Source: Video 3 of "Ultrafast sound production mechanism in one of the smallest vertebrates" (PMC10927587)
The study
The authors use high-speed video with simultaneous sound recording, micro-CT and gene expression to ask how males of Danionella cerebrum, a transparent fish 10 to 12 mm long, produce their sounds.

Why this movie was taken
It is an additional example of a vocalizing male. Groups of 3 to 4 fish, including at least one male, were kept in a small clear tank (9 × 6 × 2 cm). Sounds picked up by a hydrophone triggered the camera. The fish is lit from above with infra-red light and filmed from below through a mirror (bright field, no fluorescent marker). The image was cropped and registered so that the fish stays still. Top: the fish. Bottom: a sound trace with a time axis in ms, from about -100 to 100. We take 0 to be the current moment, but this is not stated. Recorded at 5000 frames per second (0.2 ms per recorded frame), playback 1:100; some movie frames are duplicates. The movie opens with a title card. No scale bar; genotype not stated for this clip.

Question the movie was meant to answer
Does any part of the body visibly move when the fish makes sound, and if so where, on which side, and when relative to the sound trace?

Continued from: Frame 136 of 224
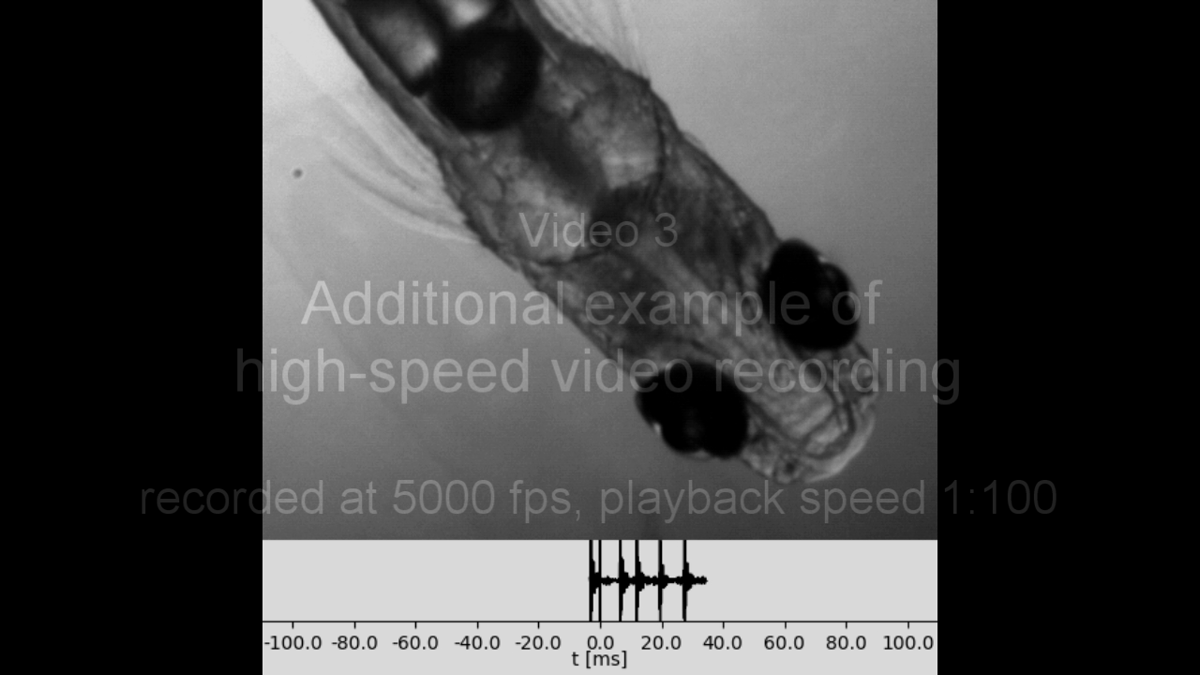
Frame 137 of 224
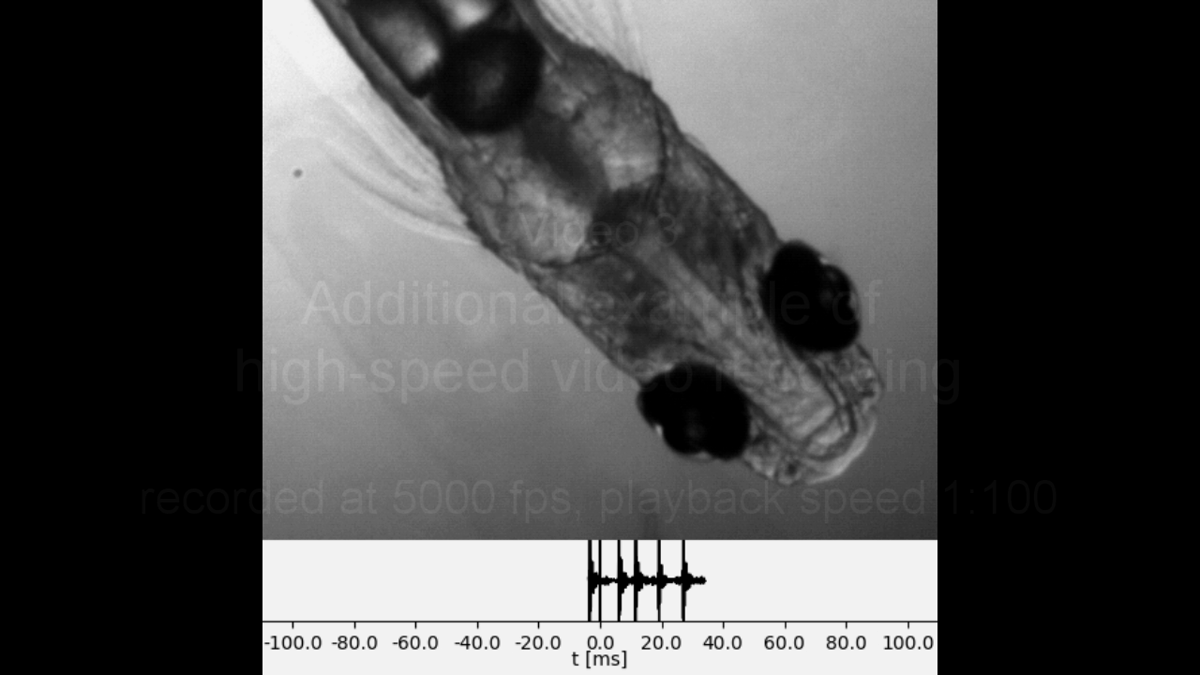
The male is still between his first and second pulses, and the flank away from the suspended particle probably still holds his front bladder chamber inward. The first pulse is now a little over 3 ms past and the second about 6.4 ms ahead. The inset head-end margin has not moved, so the compression has by now outlasted its sound, as a muscle twitch of several milliseconds would.

The particle hardly shifts over this single step, but it has crept tailward since the title began to fade, which still fits a slow forward glide.

The dark midline patch just in front of the curved line, which is probably the pectoral girdle, may be the heart. It looks unchanged, as expected: a heartbeat lasts hundreds of milliseconds, so it would be almost frozen over a 0.4 ms step. Only an unusually fast muscle or a released elastic element should move visibly at this timescale.

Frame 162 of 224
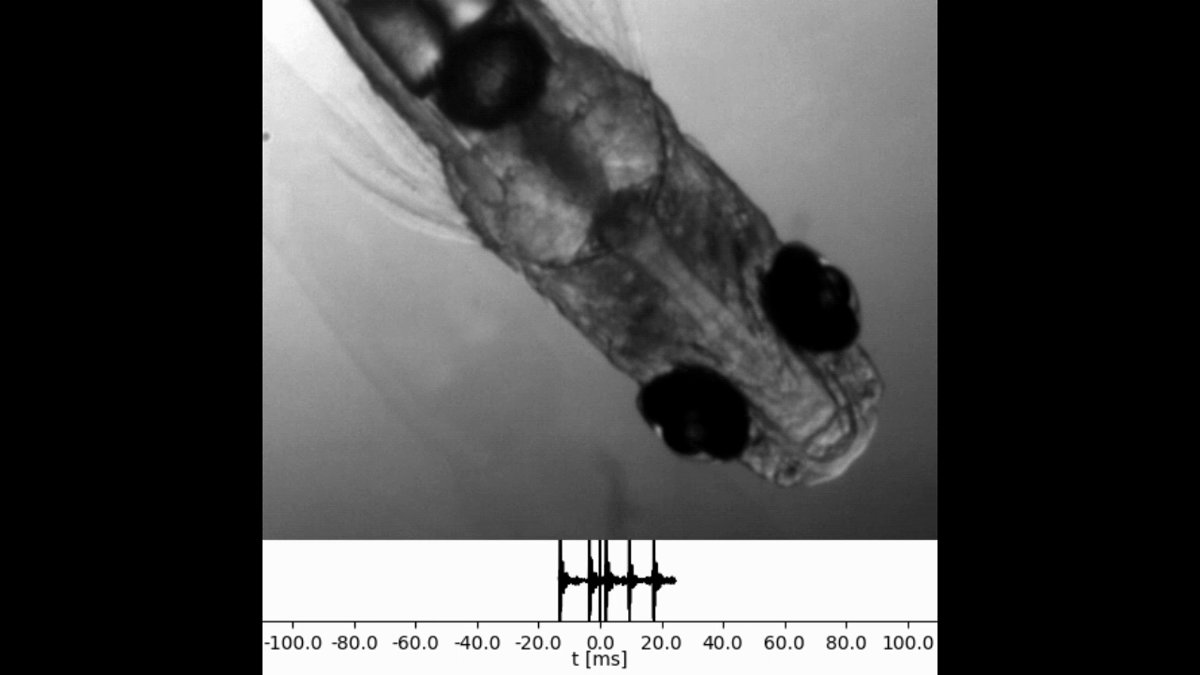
The male changes sides: one flank lets go of the swim bladder, and the other compresses it at the second pulse. About 4.5 ms after the first pulse, the front chamber's head-end margin springs outward on the flank away from the suspended particle, within about 0.8 ms. This confirms that the earlier lopsided shape was a held dent, and no pulse-sized sound accompanies the release. Both margins then rest for about 4.5 ms.

At the second pulse, the particle-side margin snaps inward by about a twentieth of the chamber's width. Most of this happens in one movie frame, at or within about 0.4 ms before the spike, with no visible slow pull on the bladder first. The tissue between bladder and body wall moves with it, while the opposite margin, eyes and jaws stay put. The particle-side dent is still held 3 ms later, with the third pulse 2 ms ahead.

So sound goes with fast inward movement, not recoil. The drumming muscle, fifth rib and cartilage on that flank (PMC8460714) are the probable movers, though none is resolved. The particle and a blurred shadow near one eye drift tailward steadily, supporting the glide; the mirror leaves left and right unassigned.

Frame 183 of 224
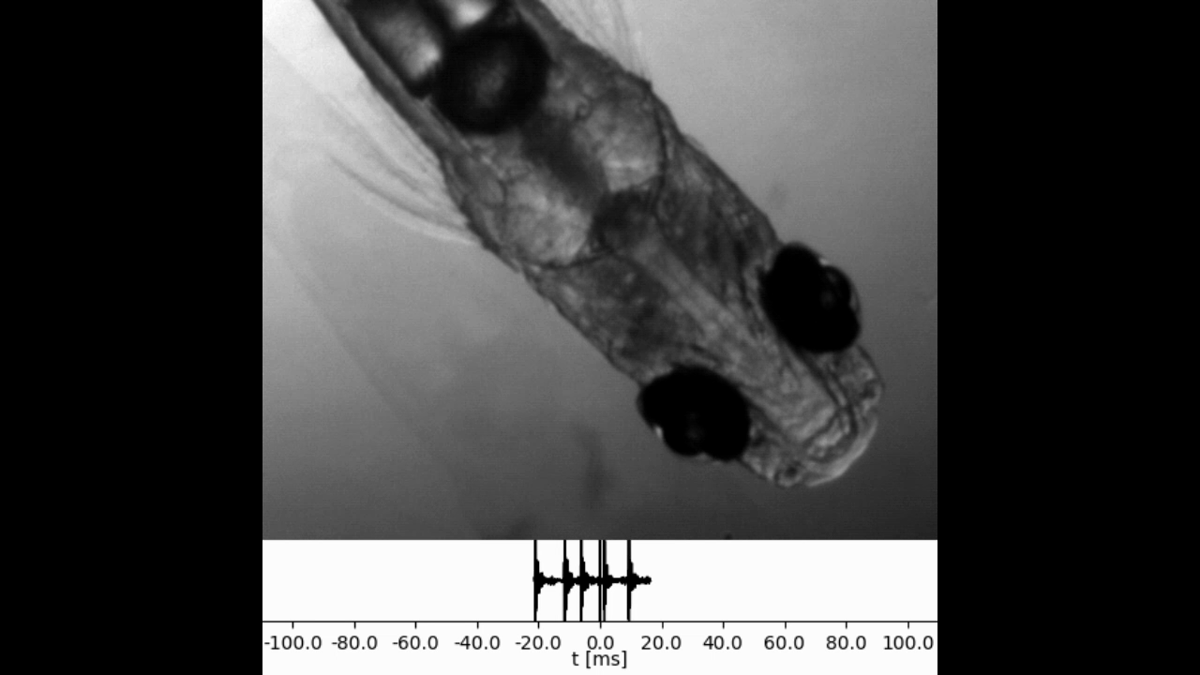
The male makes his third pulse with the flank opposite the one that made the second, so the two sides are alternating. The particle-side muscle evidently relaxes first: its dent in the front chamber disappears about 0.6 ms before the third pulse, after being held for about 5 ms. Within one movie frame of the pulse, the opposite margin snaps inward toward the head end of the chamber, while the particle-side margin hardly moves.

This new dent is held for a little over 5 ms and then springs back in less than a millisecond, about 2 ms before the fourth pulse. By the end of the interval both margins are at rest, with neither flank visibly preloading the bladder. The 5.4 ms gap between pulses two and three is thus no strain on one muscle, since each flank had its own twitch to complete.

The release makes no sound comparable with a pulse. No rib or cartilage is resolved as a separate moving part. The particle leaves the field and the shadow drifts tailward, supporting the glide; no pectoral fin stroke matches the pulse.

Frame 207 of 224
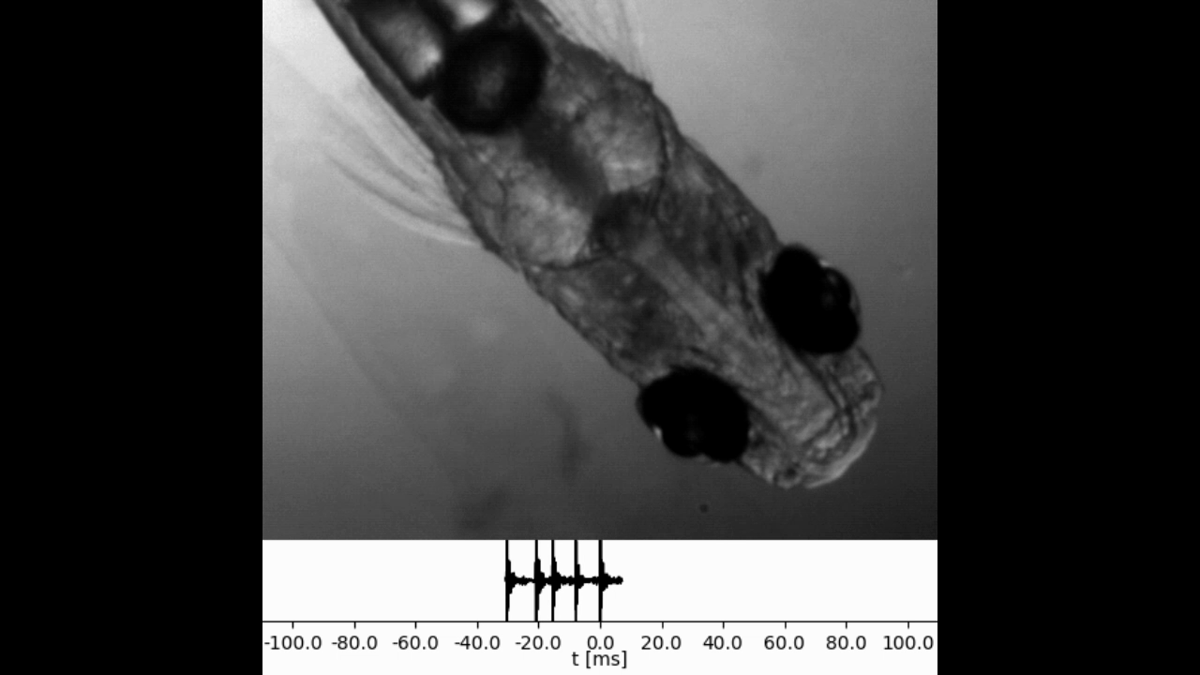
The male makes his fourth pulse with the particle-side flank and his fifth with the opposite flank, continuing the alternation. Within one movie frame of the fourth pulse, the particle-side margin of the front chamber jumps inward, in the same place and by about the same amount, a twentieth of the chamber's width, as at the second pulse. The dent deepens slightly, is held for almost 6 ms and then springs back, mostly within 0.8 ms. The bladder rests for about 2.5 ms.

At the fifth pulse, with its spike at 0, the opposite margin has just snapped inward at its head end, as at the third. Each flank therefore works at a slower pace than the call: the opposite side's pulses are about 15 ms apart and the particle side's about 13 ms, near the 60-per-second rhythm, and interleaving roughly doubles the rate. Slightly different cycles on the two sides also explain the uneven gaps.

A new particle and the shadow drift tailward across both pulses, supporting a glide unrelated to sound. The pectoral fins make no stroke per pulse.

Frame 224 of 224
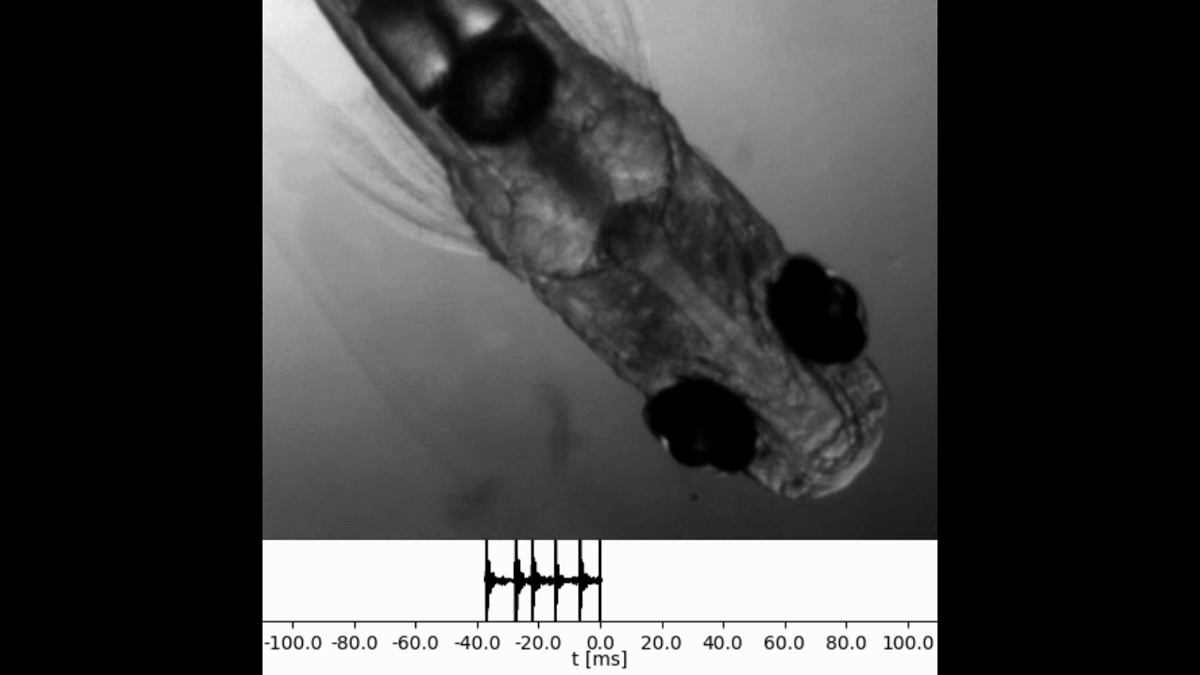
The male completes his fifth pulse by releasing the bladder, then falls quiet. The flank opposite the particle side holds its dent in the front chamber for about 5.5 ms after the fifth pulse, then its margin springs outward within about 0.8 ms, roughly 1 ms before the clip ends. The particle-side margin stays near its resting position throughout. This repeats the cycle seen after pulse three: fast inward snap with the sound, hold, fast and nearly silent release.

No sixth pulse appears in the 6.5 ms that follow the fifth. Gaps of 7 to 10 ms occurred earlier, so this does not show that the bout has ended.

In the last 3 ms the registration stops following the fish: head, eyes, pectoral girdle and bladder all advance together while the suspended particle stays in place. He is therefore moving forward through the water, at about the pace the earlier particle drift implied. The bladder margin's return is separate from this, because it happens relative to the girdle. The trace ends exactly at 0 with the clip, so 0 is almost certainly the present.

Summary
The male makes each sound pulse by snapping one side of his front swim bladder chamber inward, and the two flanks take turns. The visible sequence lasts about 37 ms and holds five pulses, at roughly 0, 9.6, 15, 22.3 and 30.2 ms after the first. Pulses two and four come with an inward jump of the margin on the flank facing the suspended particle; pulses three and five come from the opposite flank. That opposite flank is also already dented after pulse one, though the title hides the onset. Each dent is held for about 5 to 6 ms, long after most of the sound has died away, and then springs back in less than a millisecond without a comparable pulse. The probable movers are the drumming muscle, enlarged fifth rib and drumming cartilage beside the chamber (PMC8460714); none is resolved separately here. The fish glides forward throughout, with no fin stroke for each pulse.

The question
Yes: part of the body visibly moves. The place is the head-end margin of the front bladder chamber, with the tissue between it and the body wall. The margin moves in by roughly a twentieth (particle side) to a tenth (opposite side) of the chamber's width. The side alternates: opposite, particle, opposite, particle, opposite, with only one flank compressing the bladder at a time. The mirror prevents naming left and right. The inward jump takes about one movie frame (0.4 ms) and coincides with the pulse to within about that time, so sound goes with compression, not recoil. No slow pull on the bladder precedes it, although muscle could be loading the rib out of sight. Head, eyes and jaws do not join in. In companion clips from this study, calls at 120 per second also come from left-right alternation, whereas those at 60 per second come from one side alone.

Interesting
1. The call's uneven gaps (about 9.6, 5.4, 7.3 and 8 ms) arise from two more regular trains. The opposite flank fires every 15.0 and 15.3 ms, while the two particle-side pulses are 12.7 ms apart. Separate, loosely coupled motor rhythms for the two sides could explain this, as could one rhythm with variable delays. Confidence is high for alternation, low for either circuit. Bilateral muscle recordings, or silencing one side, would test it.

2. Compression is loud and release nearly silent, though both take less than a millisecond. A stiff cartilage hitting the bladder would give a sharper inward push than the bladder's own elastic return. This differs from ophidiiform fishes, in which slow muscles stretch the bladder and sound comes on recoil (PMC3251524). Confidence is high for the timing, low for the impact. A faint swell in the trace, a tenth of the displayed spike or less, may accompany releases. Filming rib and cartilage from the side at a higher frame rate would show whether they accelerate before contact.

3. Each dent outlasts its sound by several milliseconds. Its 5 to 6 ms hold may be one muscle twitch, which would limit how fast one flank can call and favour alternation for the faster rate. Confidence is moderate. Measuring twitch duration in isolated drumming muscle at the same temperature would test it.

4. The male calls while gliding with pectoral fins spread. Sonic and swimming circuits may work independently, or fin strokes may be suppressed during calls. Confidence is high for the glide, low for either explanation. Unregistered video over whole bouts would help.

